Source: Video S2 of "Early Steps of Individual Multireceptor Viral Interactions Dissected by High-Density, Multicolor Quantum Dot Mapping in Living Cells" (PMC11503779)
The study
The authors label three proteins (DC-SIGN, CD44 and galectin-9) on living immature dendritic cells, grown from blood monocytes of healthy donors, with quantum dots of different colours. They map where single dots are found over time and, in other experiments, add fluorescent virus-like particles of HIV-1 or SARS-CoV-2.

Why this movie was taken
It is the raw DC-SIGN channel of a three-colour example recording of a live cell; CD44 and galectin-9 have their own movies. DC-SIGN, a receptor that binds pathogens, is labelled with a biotinylated single-chain antibody carrying a quantum dot (QD655), shown in yellow. Labelling is much denser than in usual single-particle tracking (30 nM), but meant to leave single dots resolvable. One panel, TIRF illumination (488 nm), which lights the membrane near the glass. The caption describes no virus-like particles. Recorded at 30 frames per second for 90 s; the file has many repeated frames, so its playback timing is uncertain. Scale bar 10 µm.

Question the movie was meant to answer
How is labelled DC-SIGN distributed over the cell membrane, and how, if at all, do the spots change position over time?

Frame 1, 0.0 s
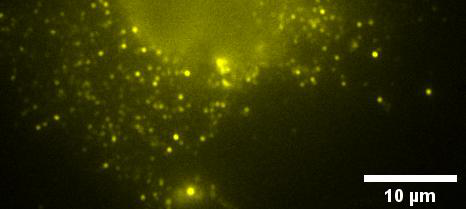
The cell is an immature dendritic cell, a sentinel that samples its surroundings for pathogens. DC-SIGN, one of its capture receptors, is a transmembrane lectin that forms tetramers and binds mannose- and fucose-rich glycans, including those on HIV-1 envelope; bound cargo is often internalised. In other work, DC-SIGN gathers in nanoclusters that are thought to strengthen binding to multivalent particles. Here no virus-like particles are described, so the recording probes the receptor's resting arrangement and whether it diffuses, stays confined or is transported.

At the start, labelled DC-SIGN is spread as many discrete puncta across what is probably thin, adherent membrane flanking the cell body, with dense patches, sparse areas and a few outlying spots that could sit on fine extensions or be dots stuck to the glass. Spot brightness varies widely: bright puncta may hold several dots, while dim ones may be single, blinking or farther from the glass. A larger bright aggregate lies at the margin of the cell body and could be clustered receptor, an endocytic compartment or clumped label. The haze over the body is probably autofluorescence and out-of-focus label from its thicker part. The nearly empty region beside it probably lies outside the cell's footprint, though no membrane marker confirms this. One frame cannot show mobility.

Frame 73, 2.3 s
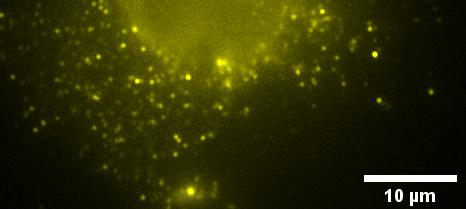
DC-SIGN is laterally mobile at the resting surface, but unevenly so. Many dimmer puncta in the spread region have rearranged beyond easy matching, while a bright spot at the body margin, one far out beside the cell and one in the patch farthest from the body stay almost fixed. Near the body, one bright punctum shifts roughly 0.4 µm and another about 0.7 µm, while close neighbours barely move, so whole-cell or stage drift cannot explain this. Diffusion mixed with local confinement, perhaps by cortical actin or binding partners, is likely; slow directed transport remains possible.

One bright spot in the spread region elongates and resolves into two dimmer ones about 0.5 µm apart, so it held at least two dots, either transiently associated or merely overlapping below the resolution limit. The larger aggregate keeps its bright core while its fringe rearranges, suggesting a loose cluster. The farthest outlying dot shifts slightly, which weakens the idea that it is firmly stuck to glass.

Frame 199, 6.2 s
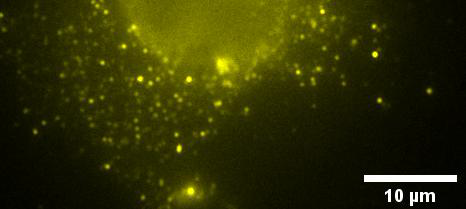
DC-SIGN units in the spread membrane keep moving independently, and labelled spots can part and meet within seconds. The pair that resolved earlier now separates fully: its upper member stays almost in place while the other moves away, leaving them more than 1 µm apart. A third spot approaches from the far side: it creeps about 0.4 µm by 4.8 s, then moves faster, and by 6.2 s it and the traveller form one bright, elongated spot. Their gap closes unevenly and from both sides, with small reversals by the traveller, which fits random diffusion better than steady transport. The overlap could be a chance encounter or the start of shared confinement; joint movement would be needed to argue for binding.

The bright spots near the body margin shift only about 0.3 µm, consistent with strong confinement. The farthest outlying dot wavers around one position, so it is probably tethered or on a flexible extension rather than freely diffusing. The large aggregate broadens as its fringe reshapes, but without visible vesicle departure or net transport, endocytosis remains unproven.

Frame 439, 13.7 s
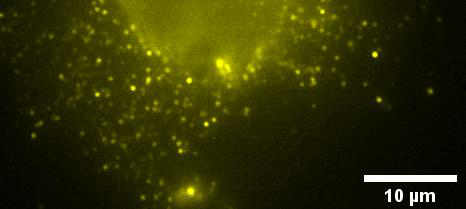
DC-SIGN keeps showing mixed mobility, and two meeting spots now behave less like a passing collision. The pair that overlapped at 6.2 s stays within about 1 µm for the next 7.5 s, appearing compact, splitting by about 0.5 µm near 10 s, overlapping again, then lying about 0.8 µm apart. That favours a shared confinement zone or brief, reversible association over stable binding, though free diffusion with chance re-encounter remains possible.

The earlier reading of strong confinement near the body was too broad: one bright spot there creeps about 1.2 µm outward with small reversals, while its bright neighbour barely moves. Beside the cell, a dimming spot shifts about 1 µm toward the body as the bright one next to it stays fixed, perhaps immobilised or glass-bound. These opposed paths argue against a common flow.

The large aggregate resolves into two lobes nearly 1 µm apart, supporting a composite structure; no vesicle visibly leaves.

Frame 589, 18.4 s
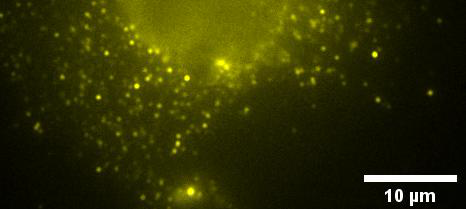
Labelled DC-SIGN still explores the resting membrane unevenly, and some spots now wander apart and back. Near the edge of the spread region, two that start about 1 µm apart separate to roughly 1.9 µm by 15.3 s, then close to about 0.9 µm by 17.6 s. If these are the same two dots throughout, a larger shared domain or chance diffusion explains this better than stable binding.

Nearby, three spots keep a chain about 1.5 µm long while their spacing fluctuates. They may occupy a corridor bounded by cortical actin or a narrow membrane fold, though no such structure is labelled.

Close to the body, bright spots shift only about 0.4 µm. One dims at 17.6 s and recovers by 18.4 s, as a blinking dot or one moving in depth would, so brightness loss alone does not mean internalisation. The aggregate's lobes draw slightly closer but persist, with no visible vesicle departure.

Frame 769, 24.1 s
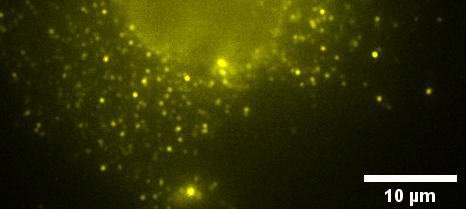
Labelled DC-SIGN keeps its mix of long-lived proximity and wandering, and two earlier pictures need revising. The two spots at the edge of the spread region overlap by 19.4 s and, if they are the same dots, stay within about 0.7 µm to the end as their common centre shifts roughly 0.5 µm. That favours a small shared domain or transient association over the chance encounters I allowed before, though the shift is too small to prove binding.

The three-spot chain instead bends into a triangle and spreads to about 2.4 µm, which weakens my narrow-corridor idea and fits diffusion over open membrane.

Near the body, one bright spot moves about 0.9 µm outward with a brief reversal, while its bright neighbour ends almost where it began, so mobility differs locally.

The aggregate keeps its core, but its fainter parts realign into a string about 2 µm long, pointing away from the body. This could be loose clusters rearranging or label in moving compartments; nothing visibly departs.

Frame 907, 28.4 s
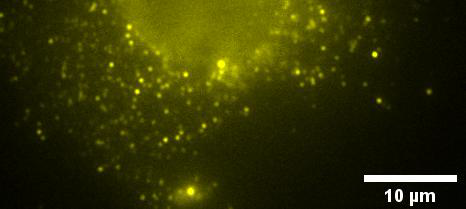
Labelled DC-SIGN goes on mixing anchored and roaming behaviour, and the pair at the edge of the spread region now parts, which weakens the shared domain I favoured. One member stays within about 0.3 µm of its place while the other, if it is the same dot, roams around it and ends about 1.4 µm away. Local trapping of one receptor beside a freely diffusing one explains this better. Nearby, the three-spot group contracts to about 1.4 µm by 27.7 s, then widens again, as independent diffusion would allow.

Beside the cell, one spot hovers until 26.2 s, then moves about 1.2 µm toward the body in fairly even steps, past a fixed bright neighbour. Transport along a thin extension is possible, but the run is too short to exclude diffusion.

Two outlying spots brighten and dim out of step without moving much, so blinking or small depth changes are likelier than loss of receptor. The aggregate's string dissolves into haze around its lasting core, which argues against an ordered row of compartments.

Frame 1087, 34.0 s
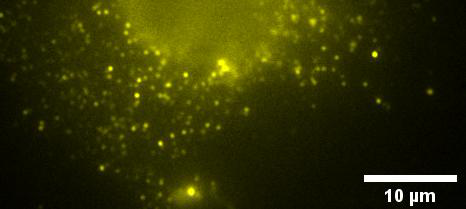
Labelled DC-SIGN keeps mixing confinement with movement, and the local trapping I proposed at the edge of the spread region holds for most of this interval. The anchored member of the parted pair stays within about 0.2 µm until nearly 33 s, then shifts about 0.5 µm, while its partner, if it is the same dot, wanders 1.1-1.6 µm away. Farther along the border, two members of the three-spot group separate slowly, the brighter one drifting about 0.7 µm outward. By about 30 s these and their neighbours form a loose row of five, roughly 6 µm long, facing the nearly empty region, as spots held near a membrane border might, though chance alignment is possible.

Beside the cell, one spot holds still until 30.3 s, moves 0.7-0.9 µm toward the body by 31.9 s, then settles. It had already moved in by 13.7 s, returned outward by about 25 s and come in again, so back-and-forth diffusion along a thin extension fits better than steady transport.

At the far margin of the spread region, a bright spot moves about 0.5 µm to join a dimmer one that was already there. It ends in a close pair that did not travel together.

The aggregate's core splits again into two lobes about 0.7-0.8 µm apart, so it is a changing cluster; nothing clearly departs.

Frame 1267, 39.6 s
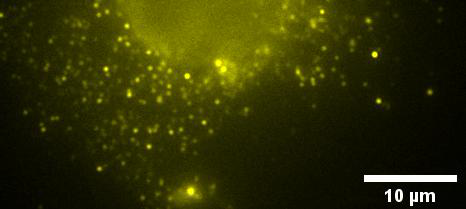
Labelled DC-SIGN can trade confinement for free wandering, as a bright spot in the row along the spread region shows. If it is the same dot throughout, it drifts about 0.6 µm by 37.8 s and as much again by 39.6 s, while its former neighbour stays within roughly 0.4 µm. They end about 2.8 µm apart, and the row breaks up. The parted pair at the edge behaves differently: the partner comes back to about 0.5 µm from the slower dot by 35.4 s, then moves out again to 1.2 µm. Free return near a partly trapped receptor, or a loose shared domain, would both fit.

Closer to the body, a bright spot holds until 34.9 s, shifts nearly 0.8 µm by 36.8 s, then hovers. A dimmer neighbour seems to reach it by 39.6 s, making it elongated, probably a chance overlap. Around it, about five spots line up at 34.9 s but scatter within two seconds, arguing against a fixed track.

At the body margin, two confined spots exchange brightness while barely moving, which blinking or small depth changes could explain. The aggregate's lobes separate to about 0.9 µm but stay at the same site, with no visible departure.

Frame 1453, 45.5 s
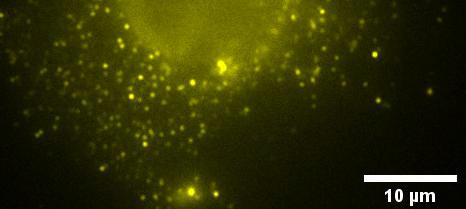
Labelled DC-SIGN keeps alternating between holding position and moving, and an encounter I called a chance overlap now looks longer-lived. The bright spot in the spread region and its dim neighbour partly separate, merge at 41.6 s, then separate again to about 0.9 µm. If these are the same dots, brief shared confinement is possible, though chance re-encounter still fits because nothing shows them moving jointly.

Close to the body, a bright spot moves about 0.8 µm outward by 42.6 s, then slows and shifts sideways, as escape from one confinement zone into another would look. Near the outer edge, one spot stays within roughly 0.4 µm while another approaches from 1.2 to 0.6 µm; these are probably the same pair that met and parted there earlier.

In the patch farthest from the body, a dot arrives rather than simply lighting up: faint label lies outside the patch at 42.3 s, a bright dot appears close by at 43.2 s, and it moves about 1 µm inward by 43.5 s before jittering beside older label. The brightening could be blinking or a change in depth, but the inward movement suggests diffusion along a fine, unmarked strand.

The aggregate's lobes close to about 0.4-0.6 µm and merge, so its parts separate and regroup at one site; no vesicle visibly leaves.

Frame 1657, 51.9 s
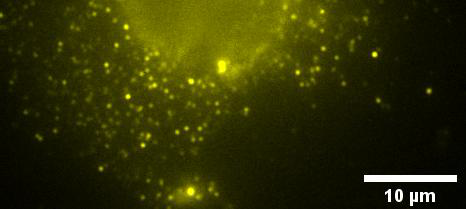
Labelled DC-SIGN now shows its clearest paired movement so far, alongside encounters that come apart. In the spread region, two dots stay about 1.0-1.2 µm apart while both shift 0.4-0.5 µm in a similar direction. That spacing is far too wide for one tetramer, so a shared patch of membrane or its underlying cortex may be carrying them; coincidence remains possible over so short a path.

At the far margin, a close pair overlaps, opens to about 1 µm by 49.7 s, then closes to roughly 0.4 µm. It behaves like a loose, reversible association or shared domain, not a stable complex.

The dim neighbour of the bright spot overlaps it near 47.6 s but, if it is the same dot, ends about 1.8 µm away, which weakens the shared confinement I suggested. The bright spot itself shifts only 0.2-0.4 µm.

The dot that arrived in the farthest patch fluctuates in brightness but stays, hovering within a small area beside the older, nearly fixed label, so it may have been captured by whatever holds its neighbours. The aggregate's core persists without visible departure.

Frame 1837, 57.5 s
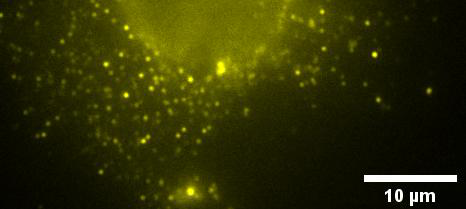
Labelled DC-SIGN mostly explores small local zones over this interval. In the spread region, the pair I took to be carried together at fixed spacing closes from about 1.1 to 0.7 µm by 53.7 s and reopens to about 0.9 µm at the end. The two dots therefore move separately, which weakens my idea of a rigidly shared patch of membrane; a common confinement zone or slow independent diffusion fits better.

The brightest spot in the spread region jitters back and forth within about 0.4 µm, as a tethered or corralled receptor would. Nearer the outer edge, another bright spot holds until 54.7 s, then shifts about 0.5 µm toward the body by 56.6 s and stops beside a dimmer neighbour, possibly a hop between zones.

Near the body, one punctum brightens from 54.7 s while staying within about 0.3 µm, so blinking or a change in depth is likelier than receptor recruitment. The aggregate bulges sideways near 55.6 s, but its core stays and nothing visibly departs.

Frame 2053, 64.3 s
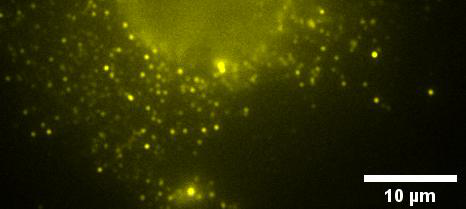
Labelled DC-SIGN keeps switching between holding and moving. The pair in the spread region that I read as sharing a confinement zone at 57.5 s now parts: one dot stays within about 0.2 µm, while the other shifts away mainly around 60-61 s, widening the gap from about 0.8 to 1.3 µm, where it roughly stays. Separate traps, with one dot hopping, now fit better than a common zone.

The brightest spot there remains corralled until 60.9 s, then drifts about 0.6 µm outward by 64.3 s, so its confinement was temporary. A dim neighbour lies beside it at 62.0 s and the spot ends elongated, so two dots may overlap. The bright spot near the outer edge leaves its dim neighbour, moving about 0.8 µm outward by 62.0 s before partly reversing, as diffusion would allow.

Close to the body, a bright spot dims sharply after 60.9 s with label still near its place, suggesting blinking, dots separating or a change in depth rather than demonstrated uptake. The aggregate's lobes rearrange at the same site, with no visible departure.

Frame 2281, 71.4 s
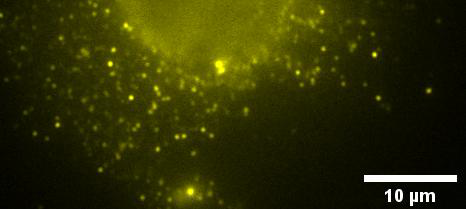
Labelled DC-SIGN keeps switching between holding and roaming, and the pair in the spread region that I assigned to separate traps at 64.3 s comes back together. The steadier dot shifts about 0.5 µm outward, while the other drifts to a 1.6 µm gap by about 66 s, then returns mainly between 67.8 and 69.0 s, ending about 0.8-0.9 µm away. Neither dot is therefore firmly trapped, and a loose shared domain or chance return is back in play.

At the far margin, a dimmer spot overlaps a bright one at about 65-66 s, making it elongated, and they part by about 67 s. If these are the same dots, the bright one then moves toward the body while the other lags, leaving them about 1.8 µm apart, so their overlap was brief.

The brightest spot in the spread region loses its elongation and wanders within about 0.7 µm, ending near its start, which suggests renewed confinement. Nearby, dim spots string out over about 3 µm around 67-70 s, a reminder that line-ups also form well inside the membrane. Close to the body, a spot nearly vanishes between 70.2 and 71.4 s; blinking is likelier than demonstrated uptake. The aggregate again shows two lobes, with no visible departure.

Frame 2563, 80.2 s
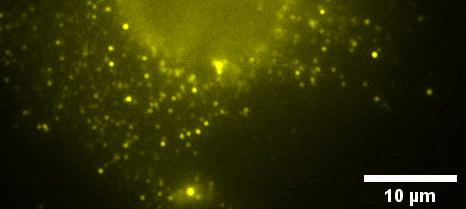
Labelled DC-SIGN near the outer edge of the spread membrane again falls into a row, close to where one lay at about 28-34 s. The recurring pair widens from about 0.8 to 1.1 µm by 75.8 s, when two neighbours join it in a chain roughly 3.6 µm long; the four, if they are the same dots, stay aligned to 80.2 s while the chain shortens to about 3 µm. Because the row recurs and runs roughly parallel to the nearly empty region, receptors may be diffusing along a cortical barrier or membrane fold. It is not the outermost edge, since labelled spots still lie up to about 2 µm beyond it. This partly revives the corridor idea, though four dots could align by chance.

At the far margin, a bright dot moves about 0.7 µm toward a dimmer one by 74.3 s, nearly pauses, then the gap closes to about 0.7 µm by 80.2 s. The approach is too uneven to argue for steady transport.

The brightest spot stays within roughly 0.3 µm, supporting renewed confinement. The aggregate spreads from two lobes into a wedge, without visible departure.

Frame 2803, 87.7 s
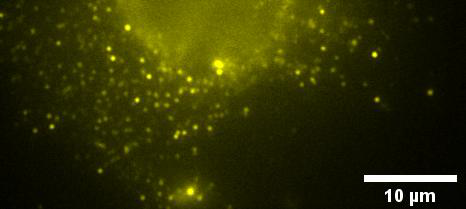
Labelled DC-SIGN keeps its outer row for most of this interval. From about 84 s, a bright spot beside the row moves about 1.3 µm toward it, slowing at the end and extending the line to five spots by 86.5 s before the row bends. Two middle spots overlap at 82.7-84.0 s, then part again. Changing neighbours along a recurring line modestly favour a cortical boundary or fold over chance alignment. A few spots still lie 1-2 µm farther out, so the row does not mark the cell's edge, and transport is unproven.

The brightest spot, which I read as re-confined, shifts about 0.8 µm by 84.0 s, then slows, as a hop between zones would look. Near the body, two spots close from 1.7 to 0.9 µm by 86.5 s without merging. At the far margin, the approaching pair instead parts from about 0.6 to 1.4 µm between 82.7 and 84.0 s, so their approach was transient.

The aggregate's wedge resolves back into two lobes, with no visible departure.

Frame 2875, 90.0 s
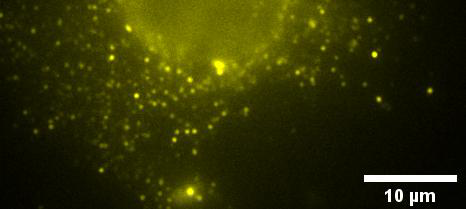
Labelled DC-SIGN still lines up near the border of the spread membrane as recording ends, with spots changing places along the row. The overlapping pair at one end of the row stays elongated to 88.9 s, then only its lower member is distinct. By 90.0 s a second spot lies about 1 µm away, either the old partner reappearing or a different dot. Farther along, other spots continue the curve beside the nearly empty region, which suits a barrier or fold running parallel to the border. A few spots lie still farther out, and no membrane marker shows the true edge.

The brightest spot holds until about 89.2 s, then shifts roughly 0.4 µm toward the body, a small hop or ordinary diffusion. Close to the body, a bright spot stays within about 0.2 µm, dims by 89.6 s and is gone at 90.0 s. Blinking is likely, but bleaching, depth change or uptake cannot be excluded so late.

The aggregate persists without visible departure. Overall, the resting receptor shows mixed, changeable mobility without a common flow; sustained transport and uptake remain unproven.

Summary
DC-SIGN is a tetrameric lectin that captures glycan-bearing pathogens on immature dendritic cells. Its nanoclusters are described as crucial for virus binding (PMC5532264), while lateral mobility could help receptors meet particles. Here, with no virus-like particles described, labelled DC-SIGN forms dense puncta in probably thin membrane around the cell body. The overall territory and the number of detected spots (about 250) persist for 90 s while individual spots rearrange at different rates. By 2.3 s many dim spots have moved beyond easy matching, while others stay fixed. Some spots hold, shift 0.5-1 µm within seconds and settle again (30-31 s and 55-57 s, for example), resembling hops between confinement zones, though a random walk can look similar. Beside the cell, one bright spot shuttles back and forth along a narrow track about 2 µm long without net transport, as diffusion along a thin extension would look. Neighbours overlap and part: one recurring pair separates, closes near 69 s and widens again by 75.8 s. An aggregate at the body margin alternates between compact and two-lobed forms without visible vesicle departure. Blinking and depth changes make fading spots poor evidence of uptake.

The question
This movie answers the question partly. Distribution is fairly clear: labelled DC-SIGN is discrete and uneven throughout, with dense patches, sparse areas and one lasting aggregate. Label alone does not reveal the cell's outline or unlabelled receptors. Movement is also clear: over about 1.25 s, spots tracked in the spread region typically move 0.3 µm, while several outlying spots keep within 0.02-0.1 µm for 90 s, so common drift cannot explain it. The mechanism is unresolved. Diffusion mixed with local confinement fits best, and sustained directed transport is not shown. In other work, impaired N-glycosylation alters DC-SIGN mobility, and galectin-9 is proposed to link the receptor through CD44 to cortical actin (PMC5532264); this movie alone cannot test that. Identity swaps, overlap, blinking and uncertain playback timing limit reliable diffusion rates.

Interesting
First, DC-SIGN mobility differs sharply by region. Time spent nearly still (under about 0.12 µm in 1.25 s) makes up roughly 8% of tracked time in the spread region, but about 78% among spots across the nearly empty area and 69% in the farthest patch. Some fixed spots also have counterparts in the companion label movies, whereas the bright spot beside the cell does not, so adhesions, membrane remnants and dots stuck to glass may all contribute. I am confident of the difference but not its cause. A membrane dye, cell-free controls and actin disruption would test it.

Second, the aggregate reshapes for 90 s at one site. It could be clustered surface receptor, an endocytic compartment or clumped label. Persistence is certain, identity is not. Clathrin or endosome markers, a surface quench and a second label would help.

Third, spots line up near the border of the nearly empty region, around 28-34 s and again from about 75 s to the end along nearly the same line. A cortical barrier or fold is possible; the outermost edge is not, because label extends 1-2 µm beyond. My confidence is low: over the whole movie, lines are hardly longer than when the same spots are randomly displaced (about 2.5 against 2.4 spots), and exceed that modestly only at times, mainly in the last 10 s (3.3 against 2.6). Membrane and actin imaging would test it.

